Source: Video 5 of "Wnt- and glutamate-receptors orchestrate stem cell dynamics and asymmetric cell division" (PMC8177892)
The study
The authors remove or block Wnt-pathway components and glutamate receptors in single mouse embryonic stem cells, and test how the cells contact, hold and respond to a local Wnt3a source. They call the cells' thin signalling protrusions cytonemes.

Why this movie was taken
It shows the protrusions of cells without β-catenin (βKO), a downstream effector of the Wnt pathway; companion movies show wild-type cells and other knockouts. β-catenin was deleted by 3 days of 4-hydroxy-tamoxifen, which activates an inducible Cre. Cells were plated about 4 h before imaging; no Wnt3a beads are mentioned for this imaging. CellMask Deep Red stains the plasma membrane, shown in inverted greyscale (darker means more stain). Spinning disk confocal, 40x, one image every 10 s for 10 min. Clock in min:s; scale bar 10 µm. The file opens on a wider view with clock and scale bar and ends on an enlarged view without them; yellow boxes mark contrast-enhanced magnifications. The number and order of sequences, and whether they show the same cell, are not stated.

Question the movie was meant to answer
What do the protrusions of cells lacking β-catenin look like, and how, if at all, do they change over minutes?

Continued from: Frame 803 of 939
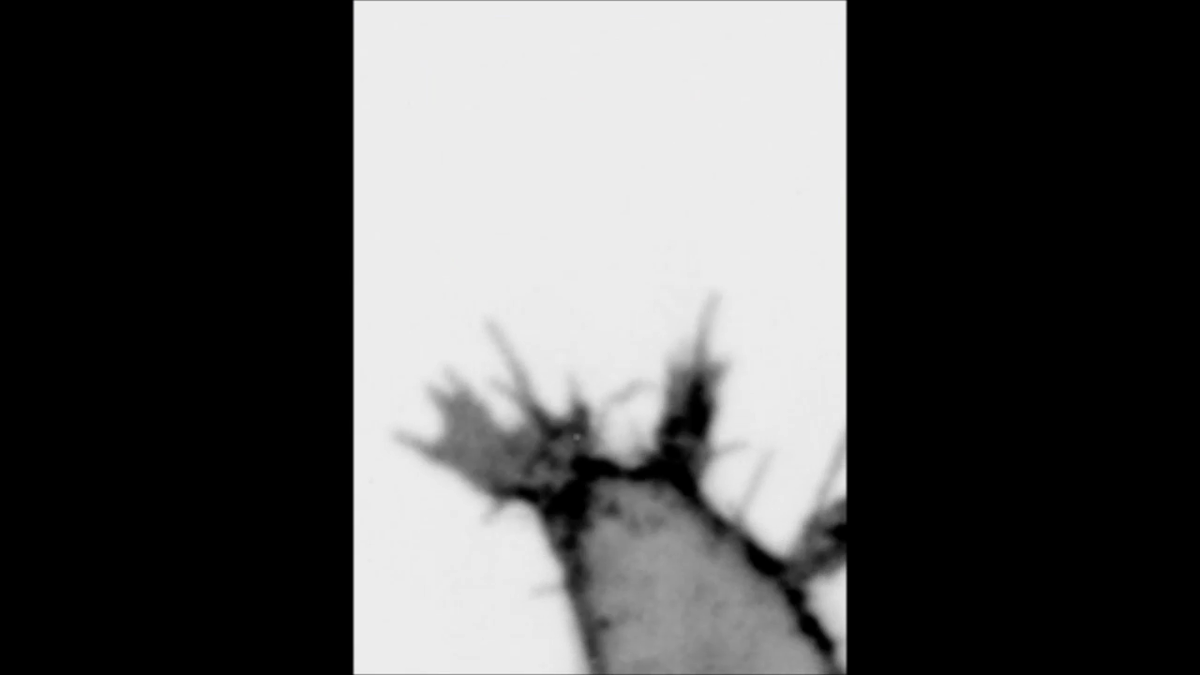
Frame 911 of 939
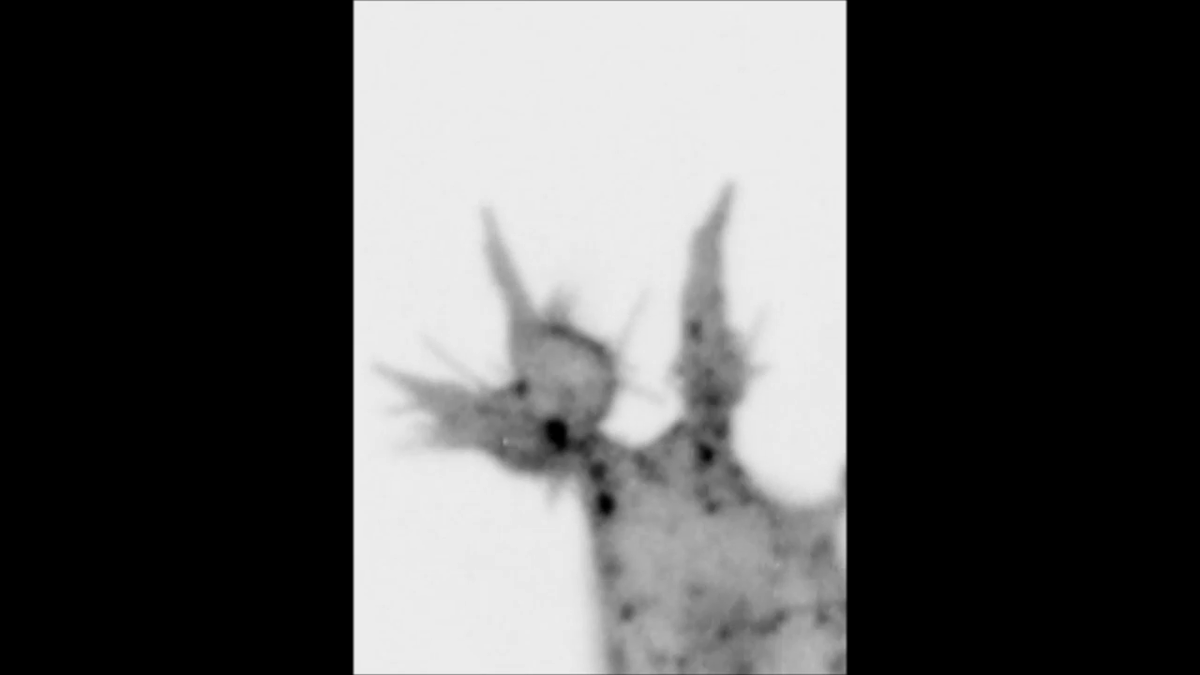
The β-catenin knockout cell switches its split pole between compact, spike-bearing arms and fast, flat spreading, so local protrusive cycles continue without this effector. The inner part of the forked side first narrows to a dense spike, then widens into a broad, evenly stained sheet with a scalloped front that joins its sideways neighbour. The sheet soon collapses into a tapered arm beside a rounded lobe with a dense rim, probably branched-actin spreading followed by a ruffle-like fold-back.

The other arm is out of step: it spreads into a paddle, briefly swells a smooth side lobe (a small lamella or a bleb), then narrows and lengthens by roughly half into a tapered extension. Spikes between the arms come and go.

The dense band along the margin between the arms disperses as they extend, consistent with stored membrane unfolding, although fading contributes; large puncta remain at their bases, perhaps endocytic. The short flank process disappears as that margin smooths and moves outward, so its tether-like hold was temporary.

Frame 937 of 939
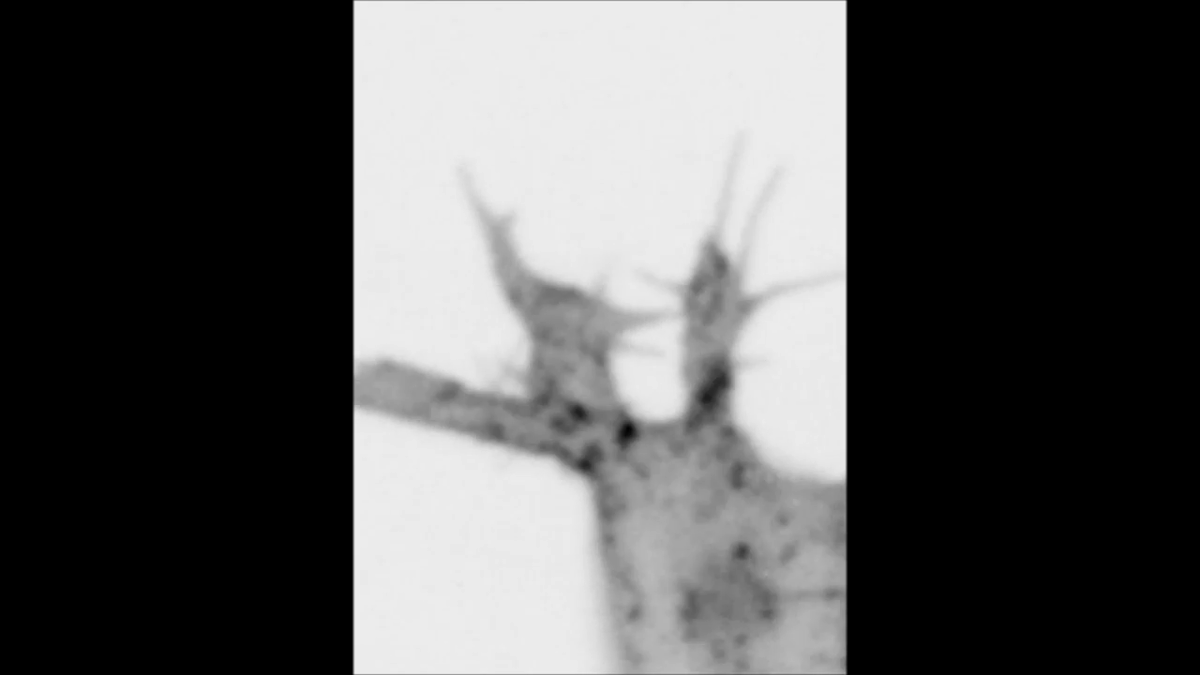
The β-catenin knockout cell ends the recording still remodelling, with each arm of the split pole doing something different. The sideways arm exchanges its spiky fan for a long, straight, smooth-edged extension that runs beyond the enlarged area. This is the roughly 10 µm reach noted earlier, probably actin-driven advance under tension between the body and a distant adhesion. Beside it, the rounded lobe loses its dense rim and flattens. It then spreads a spiky sheet that draws out into a taper almost touching the neighbouring arm, though contact is not resolved.

That neighbouring arm forks at its tip, then withdraws the sheet between the prongs, leaving thin fibres. One keeps its tip nearly fixed, as a retraction fibre would; another swings or is replaced. A side spike meanwhile lengthens outward.

Puncta rearrange at the arm bases. The stained patch now visible in the body is not new: it has been near the cell centre since the start and enters this enlarged area as it shifts toward the split pole, partly with drift of the field. It could be a perinuclear membrane compartment. β-catenin is therefore dispensable for this protrusive turnover, but one cell without a wild-type comparison cannot exclude subtler defects.

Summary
This single β-catenin-knockout mouse embryonic stem cell holds its substrate through two spread poles and repeatedly gathers in and re-extends them. Actin assembly probably drives extension and actomyosin tension withdrawal, but CellMask shows only membrane. At 0:00 both poles are broad and spiky, and the convex side bears stalked extensions and long thin processes. The spread area falls from about 210 to 170 µm² by 3:30, then stays roughly level while the arms remodel. One stalked extension advances about 6 µm by 3:50, pulls back, then partly regrows. One pole shrinks, leaving a straight fibre that lengthens because its base recedes; its tip stays fixed to the substrate throughout, once field drift is allowed for. The pole then spreads a fan by 7:10, narrows by 8:20 and fans again by 10:00. The other pole splits within two minutes into arms that cycle out of step, one reaching about 10 µm sideways by 9:40. At about 6:40 the shaft of the swollen-tipped process abruptly joins the kinked process, suggesting taut fibres. Puncta become more evident in the body, consistent with uptake. Stain fades by about 40% in margin and body alike, so the paling margin is mostly bleaching or focus. The two enlargements replay this cell rather than showing new ones.

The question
Partly answered. This cell without β-catenin has short tapered spikes, thin straight or kinked fibres, bulb-tipped stalks, and broad arms ending in fans (frames 91, 395, 697). They change over minutes: arms and fans form, collapse and re-form, and spikes come and go, while several fibres keep fixed tips and behave like retraction fibres (frames 395–635 and 697–937). A neighbour that pulls back leaves similar fibres (frames 133–187). β-catenin is therefore not required for protrusive turnover in this cell. The companion wild-type movie shows a much longer cell, roughly 100 µm between the tips of two persistent arms, with smaller side protrusions that also remodel. One cell of each cannot establish a difference, but earlier counts agree with the contrast: knockout cells were rounder, with about seven protrusions instead of five, and shorter ones; they took longer to contact Wnt3a beads, yet reacted to them normally (PMC7132109). This movie does not verify protein loss or show which protrusions carry Wnt receptors, and without a described Wnt3a source it cannot test ligand capture.

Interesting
First, new sheets fill in among fibres left by withdrawal (frames 503–635), so anchored fibres may guide re-spreading. After mitosis, other cells re-spread along retraction fibres (PMC7614879). Confidence is moderate for the association and low for guidance here. Imaging actin and paxillin, then cutting fibres by laser, would test whether advance changes direction.

Second, neighbouring arms of the split pole cycle out of step (frames 697–937); beyond a shared slow increase, their areas are uncorrelated, suggesting local rather than cell-wide control. Confidence is fairly high for the asynchrony and low for its cause. Rac and RhoA biosensors with local photoactivation could test it, with wild-type cells showing whether it depends on β-catenin.

Third, a faint patch present in the body from 0:00 gathers puncta around it, most clearly from 7:30 to 9:30, and large puncta sit near arm bases (frames 635, 937). Ruffle membrane may be internalised and gathered in a recycling compartment. Puncta also fill the wild-type cell and its arms, so they are not specific to the knockout. Confidence is low, since focus, surface folds and stain redistribution could mimic this. Dextran uptake, Rab5 or Rab11 markers and z-stacks would distinguish them.

